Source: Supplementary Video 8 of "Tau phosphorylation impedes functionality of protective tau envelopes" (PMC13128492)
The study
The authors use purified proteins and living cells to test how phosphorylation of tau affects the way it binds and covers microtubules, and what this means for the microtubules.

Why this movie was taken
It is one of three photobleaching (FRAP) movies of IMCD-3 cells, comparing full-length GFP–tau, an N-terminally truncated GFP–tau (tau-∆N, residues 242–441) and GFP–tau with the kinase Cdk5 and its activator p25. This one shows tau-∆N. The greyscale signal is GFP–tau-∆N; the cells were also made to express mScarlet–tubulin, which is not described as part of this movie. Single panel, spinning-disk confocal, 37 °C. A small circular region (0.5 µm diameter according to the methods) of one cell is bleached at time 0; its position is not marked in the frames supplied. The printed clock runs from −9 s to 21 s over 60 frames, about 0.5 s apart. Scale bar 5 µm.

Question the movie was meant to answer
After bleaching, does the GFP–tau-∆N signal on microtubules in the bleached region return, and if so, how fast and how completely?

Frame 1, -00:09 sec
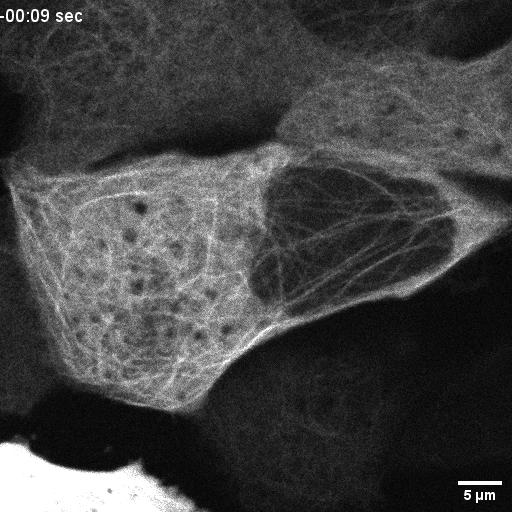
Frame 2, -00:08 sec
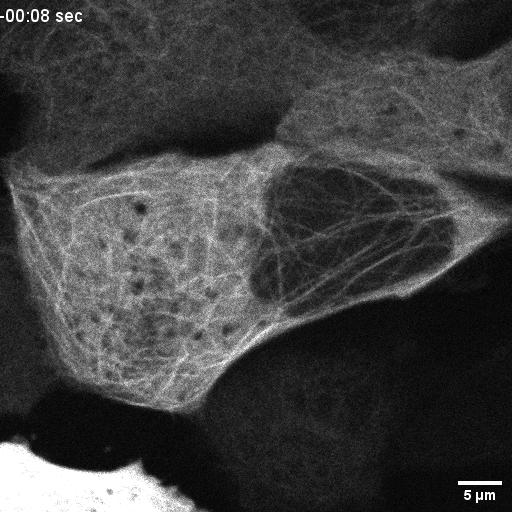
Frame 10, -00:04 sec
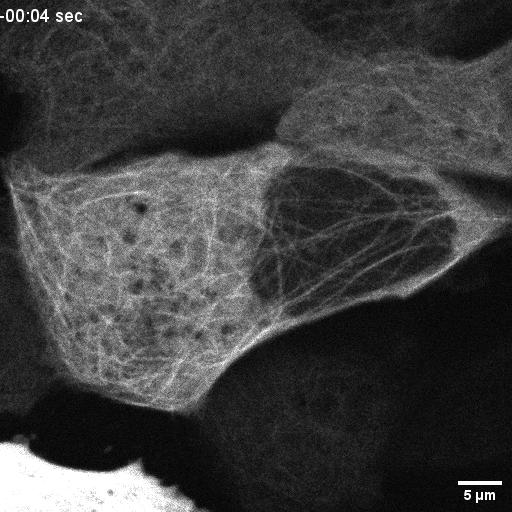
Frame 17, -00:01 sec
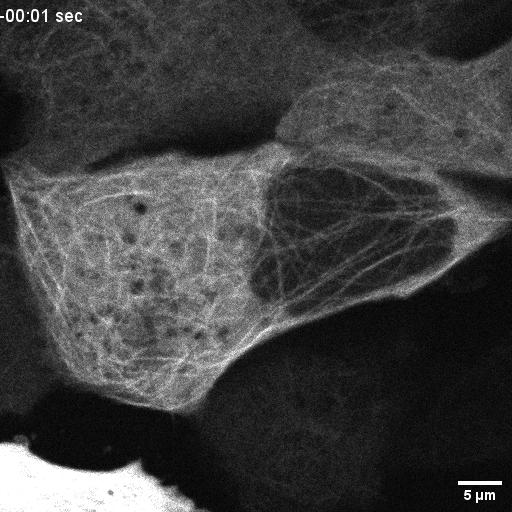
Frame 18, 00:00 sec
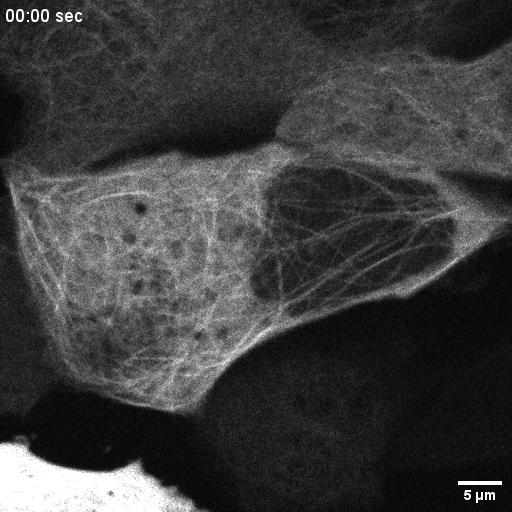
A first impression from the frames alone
Low nuclear signal suggests that much of the tau-∆N haze may be bound, not free. Seen: the cytoplasm holds a strong diffuse haze throughout, while the large oval, probably the nucleus, stays much darker with a sharp edge. Established: at equilibrium a passively permeant protein reaches a similar free concentration on both sides of the nuclear envelope, and microtubule binding does not change that. A fusion of roughly 50 kDa is near the soft limit for passive entry, so it may enter slowly. Inference: if tau-∆N has had time to equilibrate, the low nuclear signal caps its free concentration, and much of the haze would be protein on unresolved or out-of-focus microtubules or other cytoplasmic sites. The rough effective diffusion of about 3 µm²/s, probably below that of a free protein this size, points the same way. Haze and filaments recovering together would then be expected, because both would be mostly bound pools in rapid exchange. This qualifies the notes' reading of a large free pool. Slow nuclear entry, active export or organelle-poor thick cytoplasm could also explain the contrast.

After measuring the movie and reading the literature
Shortened tau looks dim in the nucleus
In one cell a shortened tau fills the cytoplasm with haze that recovers in step with its microtubule signal while the probable nucleus stays about five times dimmer, but three cells with full-length tau look much the same, so the dark nucleus alone does not show that the haze is bound.

What would settle this is missing: there is no inert fusion of the same size, no nuclear bleach, and no movie in which binding is abolished with the nucleus in view. The cause of the dark nucleus is therefore untested.

The contrast itself is real. In the one focal tau-∆N cell, the probable nucleus reads about 21 grey levels above background between filaments, against about 111 in cytoplasm, a ratio near 0.2 held for all 60 frames. Stray light makes this a ceiling. A dim neighbour with a similar oval, less certain, gives 0.35-0.45.

Part of the first reader's argument has support. In this cell haze and filament pixels return together after bleaching: 0.45, 0.63, 0.71 against 0.44, 0.64, 0.72, and filament contrast returns with total signal. Whole-curve fits differ (3.6 and 1.15 s), which I attribute to filaments moving. The patch spreads at roughly 1.4-3 µm²/s, slower than expected for free protein of about 50 kDa (established knowledge). Rapid exchange with microtubules would explain this, and others have used such slowing to estimate bound tau in neuron-like cells.

Using the nucleus as a gauge of free tau is the weak step. A dark nucleus appears in 3 of 3 well-imaged cells with other constructs: full-length tau, about 0.25 and at most 0.17, and tau-Cdk5, 0.21. Full-length tau is more enriched on microtubules (1.7 against 1.3), so binding does not obviously set the ratio. Slow entry or transport is the simpler reading, about 50%. Wild-type GFP-tau is likewise cytoplasmic in HEK cells, where a phospho-mimic enters by importins. Against me: four clear cells are few, full-length tau is larger and expected to stay out anyway, and an out-of-focus oval in a dim tau-Cdk5 neighbour looks bright rather than dark.

In one tau-∆N cell at raised pH the filament pattern vanished (correlation with tubulin 0.84 to 0.24), while haze in the same pixels stayed at 0.87 and later 1.09. Haze of this strength persists with little visible binding. But its fine pattern changed (correlation 0.50 against 0.91), brightness and focus shifted, and release of unresolved bound tau would also leave haze, so this does not decide.

Fig. 3 shows this cell with part of the oval cropped off; the paper measures haze only beside microtubules and, in the passages I read, does not discuss the nucleus.

Verdict: observation confirmed; bound haze possible, not shown; cytoplasmic location and fast binding of tau are already known.

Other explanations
A. First reader's reading: N/C about 0.2 caps the free fraction, so most haze is bound. For: slow effective diffusion; co-recovery; reports of >80% of full-length tau bound in neuron-like cells and tenfold slowing by binding. Against: needs nuclear equilibration, not shown; similar N/C for the tighter-binding full-length tau; ∆N is the weaker binder. pH movie, 1 ∆N cell: once pH 8.4 removed the filament pattern (correlation of GFP-tau-∆N with mScarlet-tubulin 0.84 to 0.24), haze in the same pixels was 0.87 of before, while the tubulin channel fell to 0.82 and the whole-cell GFP to 0.78; haze was 1.09 at about 2.7 min. Haze of this strength thus persists with little visible binding. It does not settle the earlier state: release of unresolved bound tau would also leave haze, and focus or brightness shifted at the same step. About 25% that most haze is bound.
B. Active export or retention at non-microtubule sites: not excluded, about 15%.
C. Optical or geometric cause, or the oval is not a nucleus: stray light would brighten the oval, not darken it; size, crossing filaments and the similar look in the other FRAP movies favour a nucleus. About 5%.
The remainder is unassigned.

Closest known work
Nearest: PMC9113199 (opened): in HEK-293 cells EGFP wild-type tau is almost entirely cytoplasmic, while pseudophosphorylated tau is nuclear and requires importins. Same: GFP-tau kept out of the nucleus in a non-neuronal line. Differs: full length, no tau-∆N, no estimate of free fraction.
PMC9205779 (opened): >80% of tau bound at physiological conditions, kiss-and-hop exchange, effective diffusion as a readout. Differs: neuron-like processes, full-length tau and TauC3, no nuclear argument.
PMC10891143 (opened): tenfold reduction of effective diffusion by binding, bound fraction computed from it. Differs: other constructs and cells.
PMC9437005 (opened): passive pore barrier, 40-60 kDa often cited, yet a GFP dimer of about 50 kDa enters permeabilised nuclei. It supports both the premise and the doubt.
PMC13128492 (source, opened in passages).
Only search hits, not opened: PMC5492851, PMC11785194, PMC4431475, PMC4932628.
Left as new: only a rough N/C for tau 242-441 in one IMCD-3 cell and the co-recovery of haze and filaments in that cell; no new mechanism is shown.

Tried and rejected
Nuclear response to cytoplasmic loss after the bleach: 0.995 against 0.972, too small a change to detect exchange and silent about hours. Haze maps before and after pH release: pixel correlation 0.50 for ∆N against 0.91 between consecutive pre-treatment frames, a change that could be read as haze rearranging on release, i.e. in favour of the bound reading, but focus and tubulin brightness changed at the same step. In the same test interfilament haze rose at once in full-length (1.11) and tau-Cdk5 (1.10) cells but not in ∆N (0.87). Separate time constants for haze pixels (3.6 s) and filament pixels (1.15 s) from single-exponential fits: go against co-recovery if taken at face value; set aside because the first five points coincide and the plateaus (1.05, 0.87) part as filaments move. The two estimates of D disagree twofold. First script failed on the scale-bar line and was rerun. Outlier frame 27 in the full-length pH movie not used.

